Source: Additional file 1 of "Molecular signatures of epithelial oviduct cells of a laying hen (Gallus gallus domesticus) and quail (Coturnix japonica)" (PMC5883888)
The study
The authors take three parts of the oviduct (infundibulum, distal magnum, proximal magnum) from laying hens and quails, grow primary cell cultures from them, and compare the expression of oviduct, epithelial and stem-like/progenitor genes in tissue and in culture. In the bird, the oviduct lining contains ciliated cells and nonciliated secreting cells.

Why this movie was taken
It is part of the basic description of the primary cultures. It shows oviduct cells, isolated with collagenase and grown in plastic flasks, with no genetic modification and no fluorescent marker described. The view is a single panel of transmitted light, apparently phase contrast (the paper describes a Zeiss Axiovert 40 with a Canon EOS 600 camera). The paper does not say whether these are hen or quail cells, which oviduct part they come from, or the culture age. Frame interval, duration and magnification are not given, and there is no scale bar or clock in the frames.

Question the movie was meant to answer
What do the cultured oviduct cells look like, and what movement, if any, can be seen in the living culture?

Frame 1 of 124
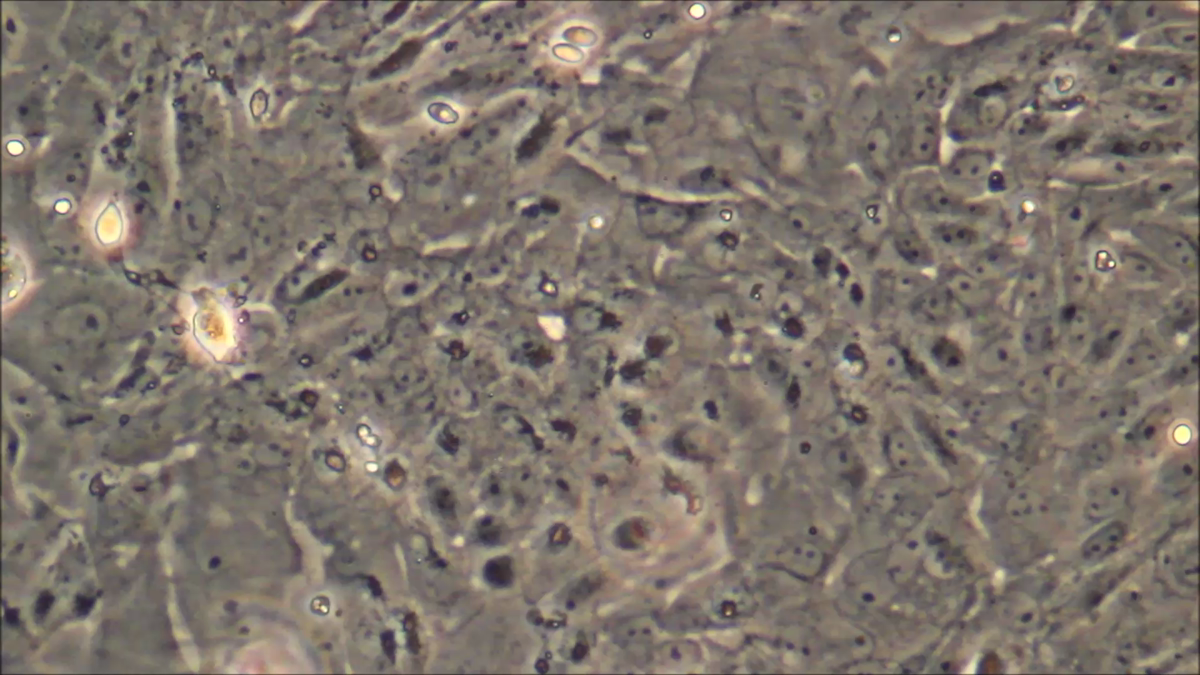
The oviduct epithelium works as a partnership. In the bird, nonciliated cells secrete the egg's coatings, while ciliated cells beat dynein-driven cilia to move fluid and mucus along the surface. Here that lining has been freed with collagenase and regrown on plastic, without hormonal cycling or a normal underlying stroma, so the movie asks what form the cells keep and whether anything in the living culture still moves.

The cells have attached, spread and become nearly confluent. Most lie flat and closely apposed, as epithelial cells do, with pale oval nuclei holding one or more phase-dark nucleoli, the sites of ribosome production. The sheet is not uniform: small, crowded cells fill the middle, very broad, thin cells lie toward one side, and elongated cells, perhaps fibroblast-like contaminants or stretched epithelium, run along its edge. Many of the crowded cells carry a dense, dark clump, often with a ragged, spiky edge. These clumps could be tufts of cilia seen from above, secretory granules, lysosomes or shrunken dying cells; one still image cannot tell. In chicken oviduct cultures elsewhere, ciliated nonsecretory cells were cobblestone-shaped and mixed with fibroblast-like cells (PMC8255889). A few rounded, refractile cells sit on the sheet, loosely attached, and are probably dying or detaching, though dividing cells also round up.

A single frame cannot show beating. Rapid, rhythmic change confined to the ragged clumps would be the sign to look for.

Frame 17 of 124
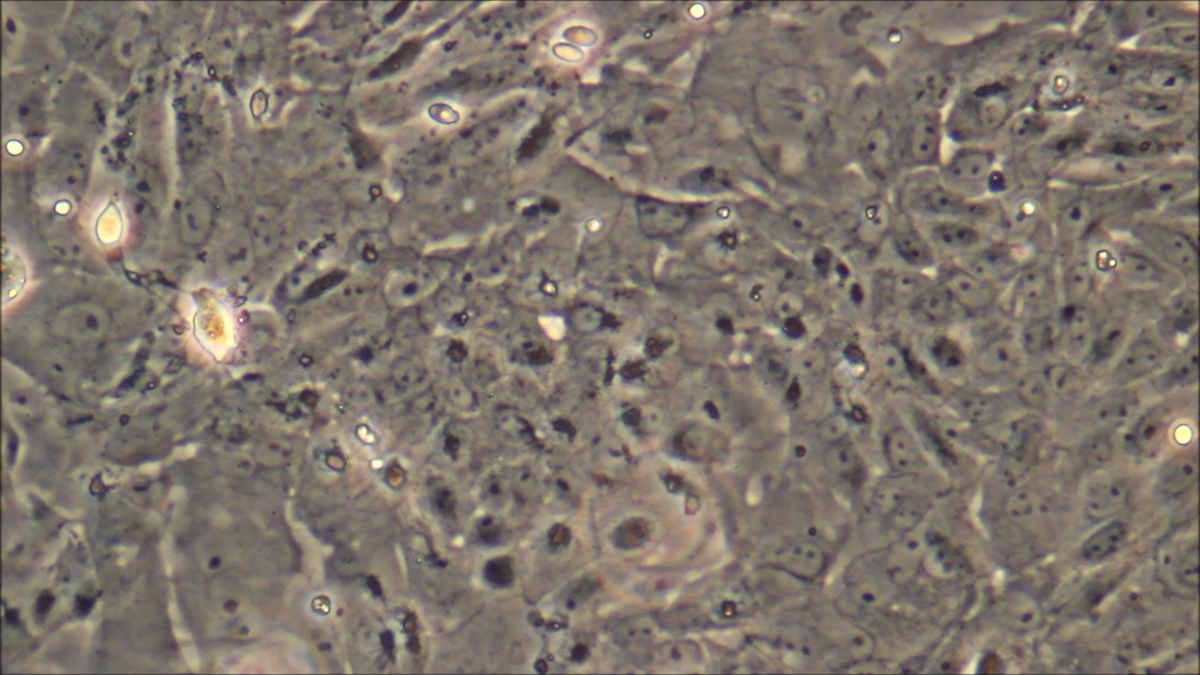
Ciliated cells in the crowded patch are beating. About thirty of the dark, ragged clumps change outline and brightness from one recorded image to the next, turning dark, bright-centred and dark again and waving their spiky edges without leaving their cells. The alternation is rhythmic, repeating about every two to four images, so thermal jostling, which is random, cannot explain it. These clumps are best read as tufts of motile cilia seen from above and driven by dynein. Single cilia are not resolved, and beats may be faster than the recording can follow.

Beneath this activity the cells stay anchored: borders, nuclei and nucleoli hold, and no cell crawls, divides or detaches. The elongated cells, the broad, thin cells and the large refractile cells show no such flicker, and neither do some dark clumps within the patch, so dark contrast alone does not mark a ciliated cell.

A few small particles near the sheet creep slightly while blurred bodies in the medium above hardly move. The beating cilia could be stirring the fluid close to the cells, though this does not prove it.

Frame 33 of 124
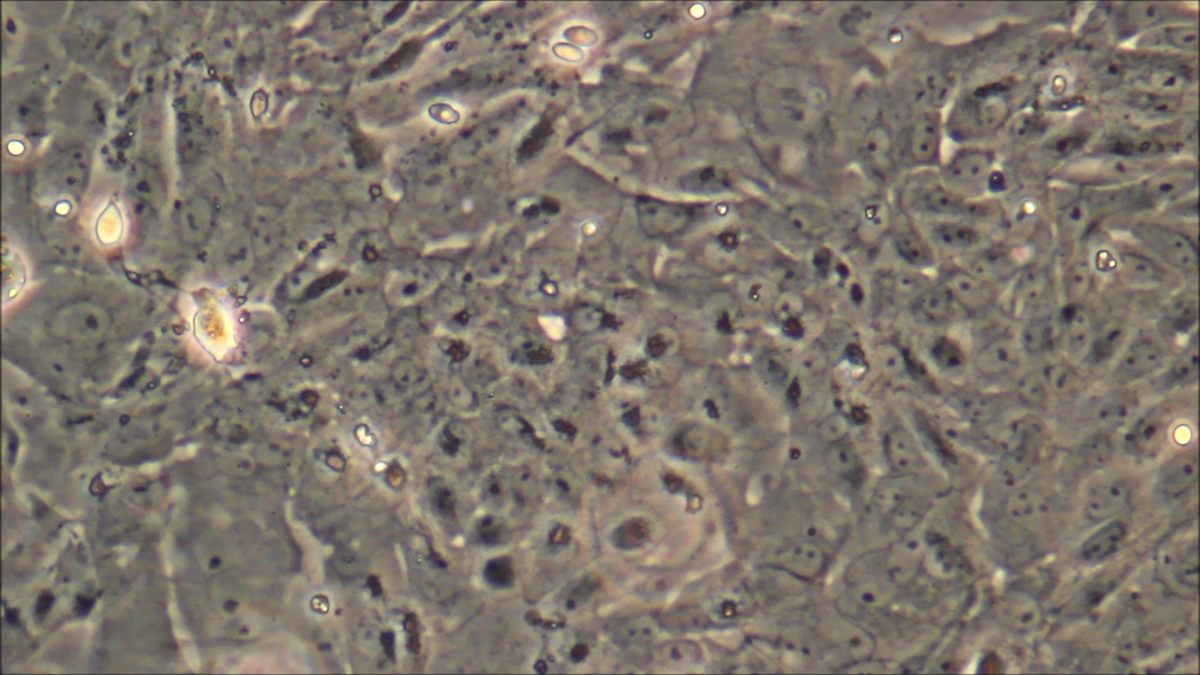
The ciliated cells keep beating, each at its own tempo. Some tufts alternate on nearly every recorded image, while others need three or four images for a cycle, so the patch behaves as many separate ciliated cells rather than as one synchronized field. That is what dynein motors cycling independently in each cell's cilia would give. The recording rate is too slow to exclude faster true beats in some tufts.

The sheet itself stays quiet: borders, neighbours, nuclei and nucleoli do not move. The dark clumps stay on the same cells, as tufts rooted in a cell surface would, and nothing shows release of stored material.

A bright particle at the edge of the patch shifts across until it lies against its darker neighbour. Several others over or beside the crowded cells creep on, not all the same way, although the out-of-focus bodies higher in the medium stay almost still. Movement confined to the fluid near the cells fits local currents stirred by cilia; weak convection could contribute. The large refractile cells neither divide nor detach.

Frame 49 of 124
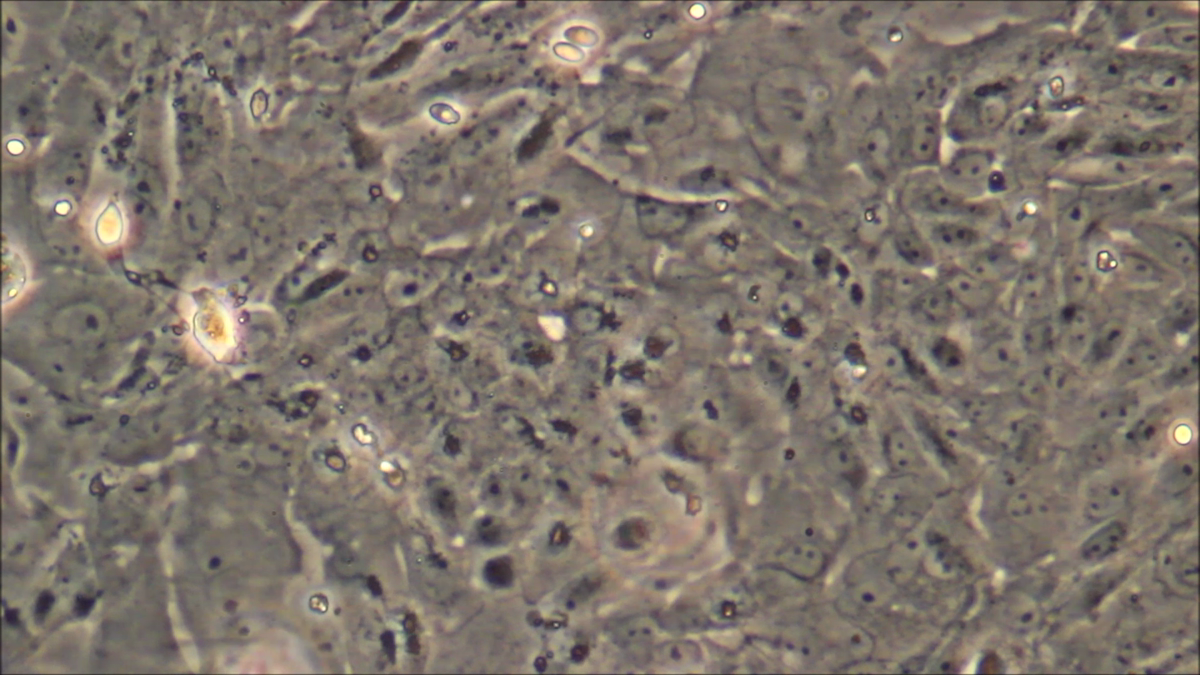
The ciliated tufts beat on through small disturbances of the medium. The out-of-focus bodies above the sheet hop together near frame 35 and again near frame 47, then fall back, although they lie over widely separated cells. A shared hop points to a knock or movement of the flask, not to the cells. The tufts keep alternating at their previous strength before and after, so their motion comes from their own motors and not from the moving fluid.

The refractile body near the broad cell beside the crowded patch changes its outline and brightness while keeping its place. It is probably held to the surface and rocked by cilia nearby, since its change also has a rhythmic part. The bright points that come and go in many dark clumps are the tufts themselves swinging through their beat.

Borders, nuclei and nucleoli hold, and no cell divides, crawls or detaches. Small particles near the crowded cells continue their slow creep, carried by fluid close to the surface rather than tethered.

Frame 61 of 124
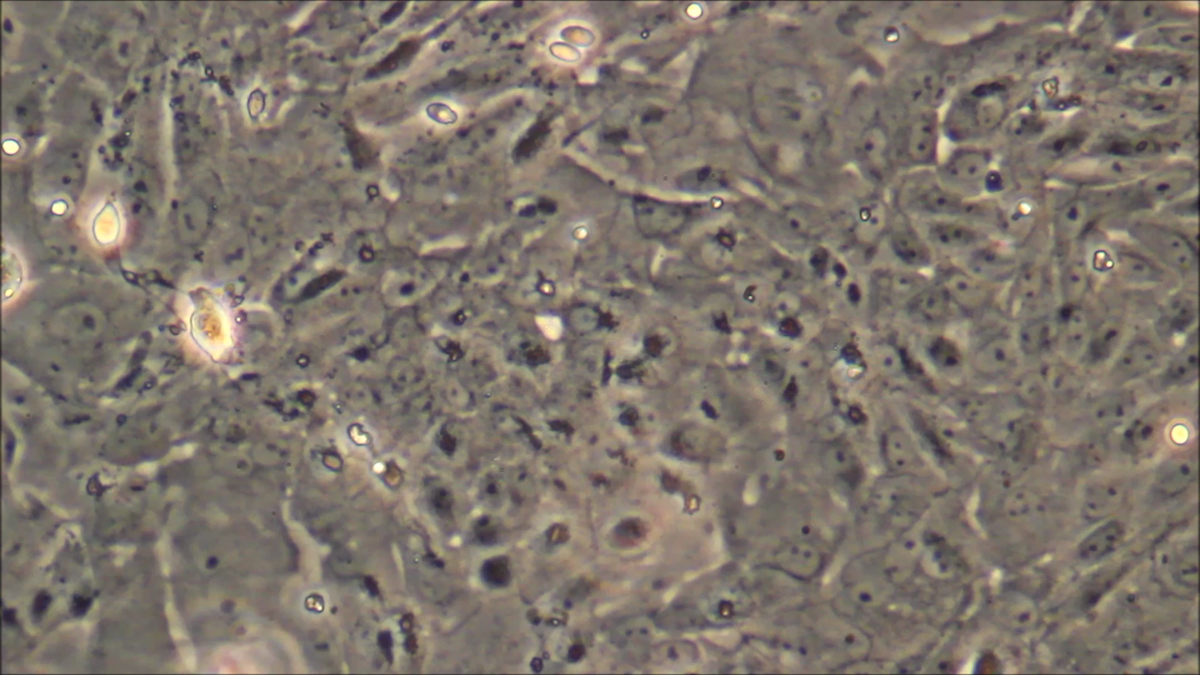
The medium is shaken and then begins to flow, while the ciliated cells beat on beneath it. Floating, ringed bodies over different parts of the sheet hop together several times, notably near frames 52 and 56, and at frame 61 all start off in the same direction. The whole field also shifts by a few pixels over these frames. Movement of the flask is therefore the likely cause of both.

This explains the large, raised-looking cell beside the crowded patch. Its curved contours fade, return and fade again because a blurred body hanging above it hops with the others; the angular outline seen between times is the cell's own border, which does not change. The cell surface is not visibly deforming.

Ciliary beating is seen elsewhere, in the dark tufts of the crowded cells, including two beside this large cell. They continue their rapid, rhythmic alternation at unchanged strength through the shaking. The shaking moves everything in the fluid at once, whereas each tuft moves at its own rhythm and stays in place. Nuclei and borders keep their arrangement.

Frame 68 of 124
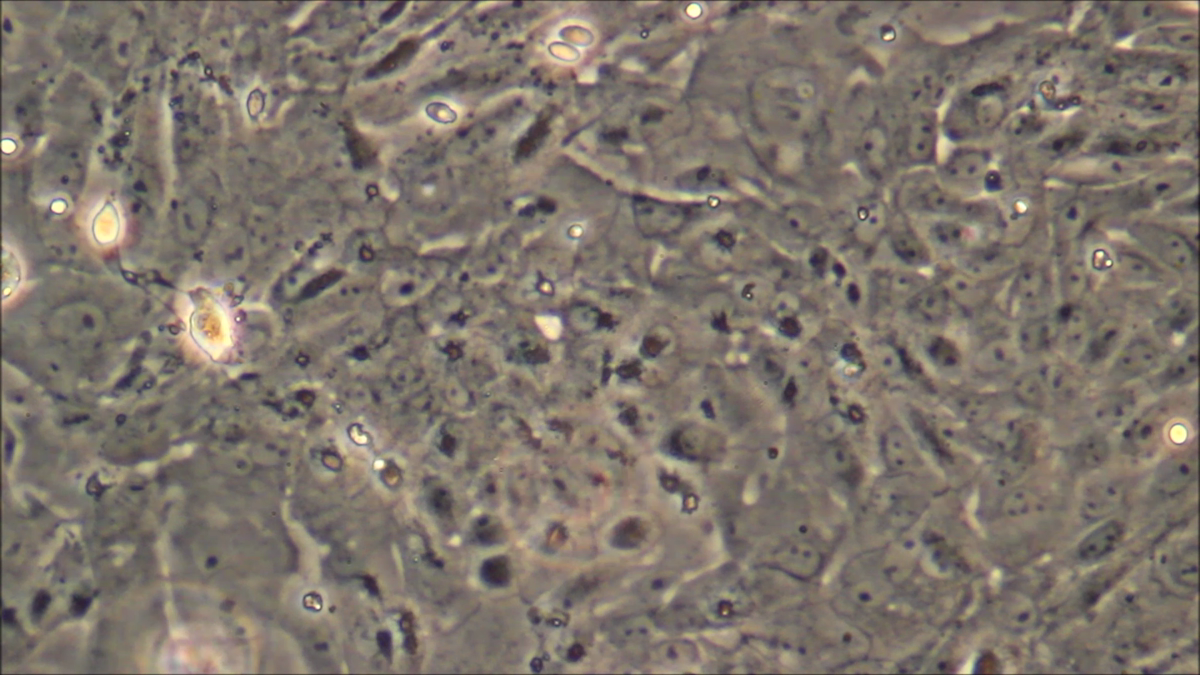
Two kinds of movement now run together: the ciliated tufts beat in place, and the medium above them flows. A blurred body ringed by diffraction fringes slides off the large cell and over the crowded cells, and a second drifts the same general way above the broad, thin cells. Both are probably detached cells or debris floating above the focal plane. The flow started abruptly after the shaking, and it moves bodies over widely separated regions at once, so handling or tilting of the flask is its likeliest source. Cilia that were already beating cannot by themselves explain such a sudden, field-wide start.

Small refractile bodies far from the crowded patch, which had stayed nearly still, now begin to shift with the flow. Particles near the patch were already creeping, so their motion is now a mixture.

About thirty tufts in the crowded patch keep their rhythmic flicker with no visible speeding or slowing. Cell borders and nuclei hold position.

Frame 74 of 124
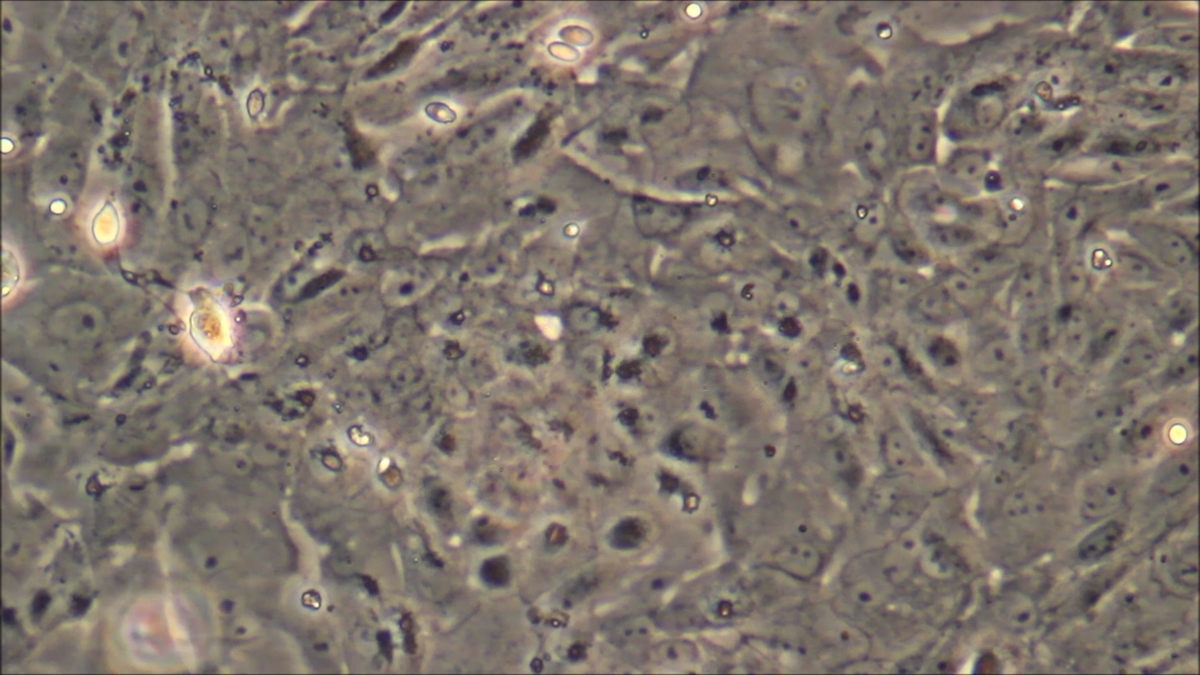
The ciliated cells keep beating under a steady drift of medium. The out-of-focus bodies above the crowded cells and above the broad, thin cells move the same way by similar distances; a third, over the cells on the far side of the crowded patch, goes about half as far. Parallel motion across separate regions supports bulk flow, slower in some places or at some heights. Small refractile bodies nearer the sheet creep much less, as expected in the slower fluid beside a surface or where adhesion holds them.

Ciliary tufts beneath the passing body change tint and sharpness as its optical shadow crosses them, but they also go on with their own rapid alternation. The two are easy to separate: the shadow is a slow change that sweeps from cell to cell, while the beat repeats within a few images and stays on one cell. Neither shows secretion or granule traffic.

No cell border or nucleus shifts, so beating this vigorous does not visibly deform the sheet that carries it.

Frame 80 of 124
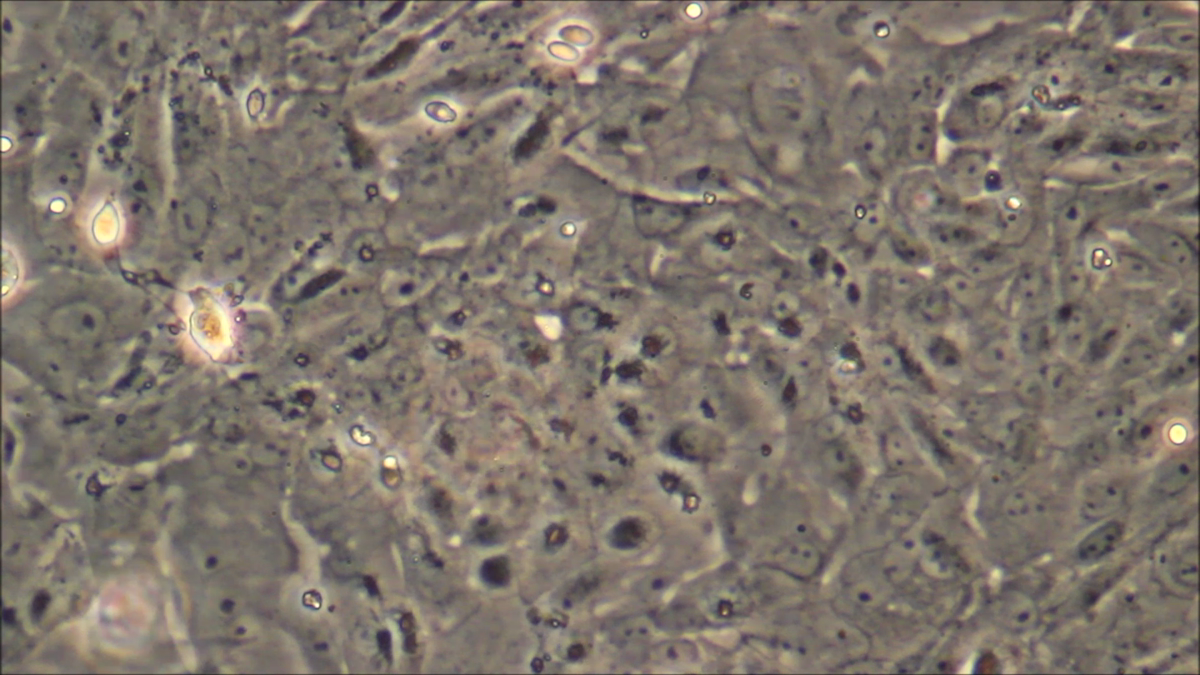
A particle at the edge of the ciliated patch is being swung around. The bright body beside a darker neighbour pivots from its flank to its far side within a few frames and stays attached, while the neighbour itself flickers. Beating cilia probably turned it, although the flow could also have pushed it over. Its path is not that of the bodies in the medium, so bulk drift alone does not explain it.

The medium still flows overhead. The floating bodies glide on in the same direction, the one above the broad, thin cells going farther than the one beyond the crowded patch. Different heights in a flow that slows toward the plastic could explain this, as could uneven flow. Small refractile bodies near the sheet move only a fraction as far.

The tufts of the crowded cells alternate as before, and the sheet that bears them does not rearrange: borders and nuclei hold, and the large refractile cells remain attached and unchanged.

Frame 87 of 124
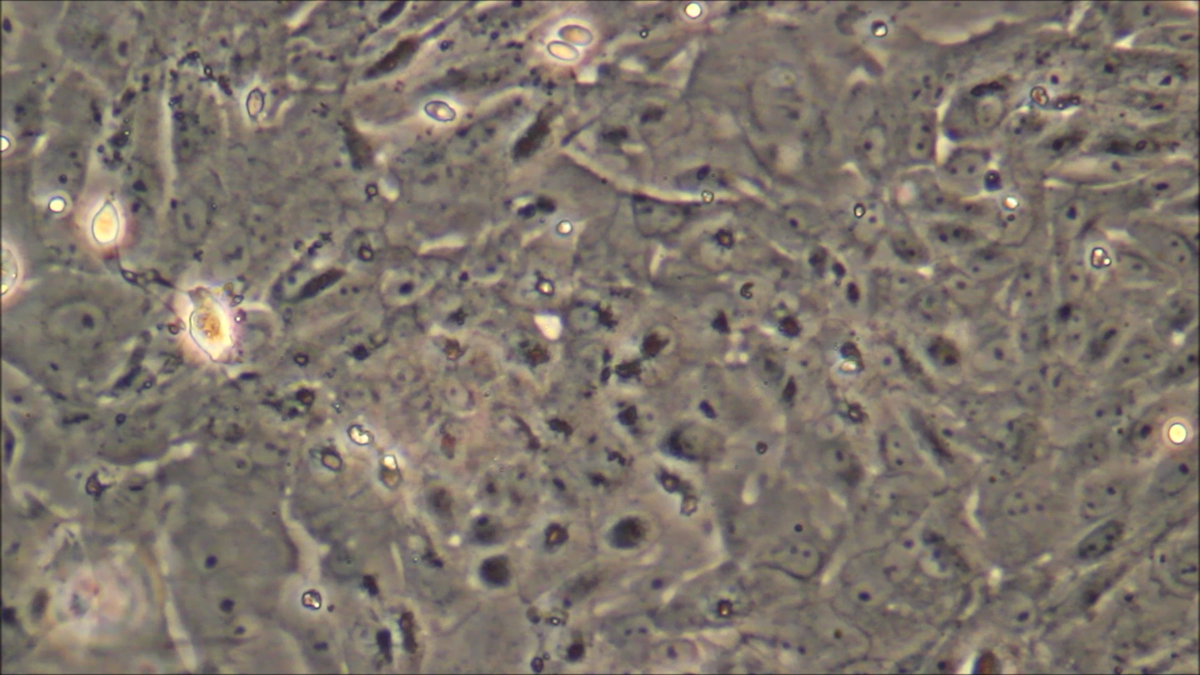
The ciliated patch goes on beating while the drift above it slackens a little. The floating bodies keep their shared direction but cover less ground per frame than when the flow began, which fits a disturbance that is dying away.

The body above the broad, thin cells now seems to hold darker specks. They lie where a dark clump of the sheet was already visible before the body arrived, so they are most likely that clump showing through and not a change in the floating body.

A bright spot that vanishes beside a dark neighbour in the crowded patch is one phase of a ciliary tuft's swing, since such spots come and go every few images at fixed places. Other small particles creep slightly with the drift. The tufts' rhythm and strength do not follow the flow, as expected if intracellular ATP and dynein, and not the moving medium, drive them. The refractile cells, nuclei and borders do not change.

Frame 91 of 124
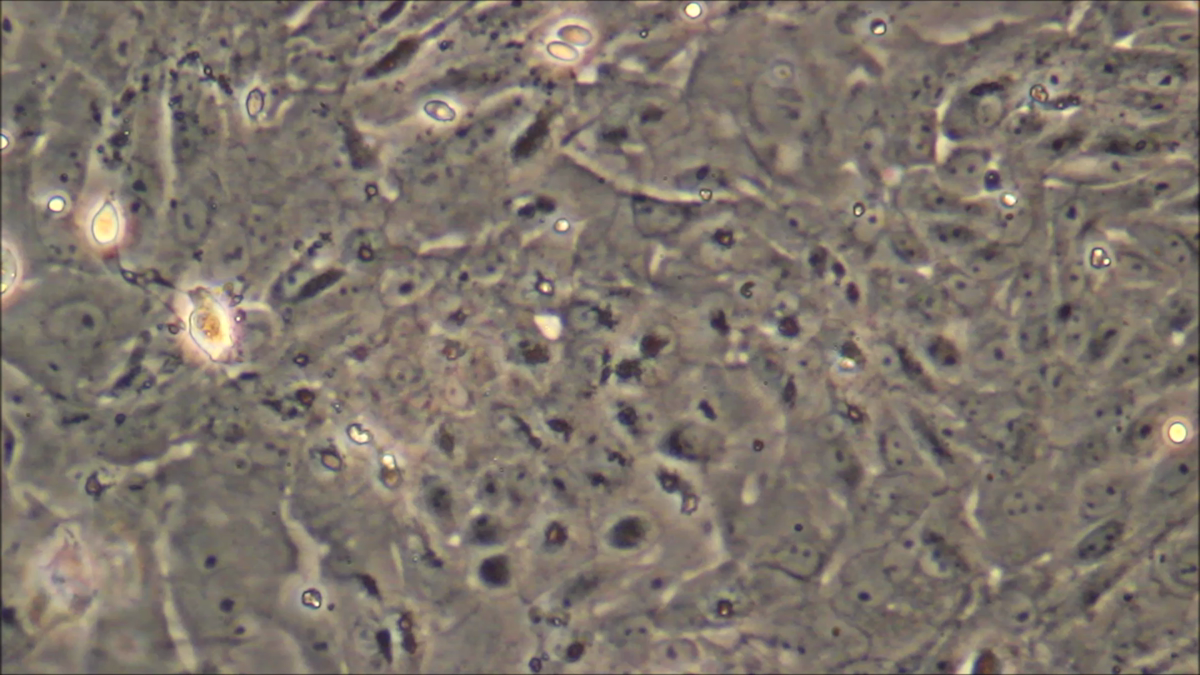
Ciliary beating continues at the same places, so each active tuft belongs to one cell and is not passing debris. Even over these few images most tufts run through their dark and bright phases, and they stay rooted while the medium moves on over them.

The body above the broad, thin cells drifts farther, and the dark specks within it become less distinct as it moves off the fixed clump beneath. Its own shape therefore need not have changed. The body beyond the crowded patch moves the same way, again more slowly or through a slower layer.

Over the crowded cells, the floating body's faint shadow moves on, and some clumps beneath recover their earlier tint without moving. This slow, travelling change is optical, and argues against release of stored material. Several small refractile bodies creep a little with the drift. The large refractile cells stay attached, and borders and nuclei hold.

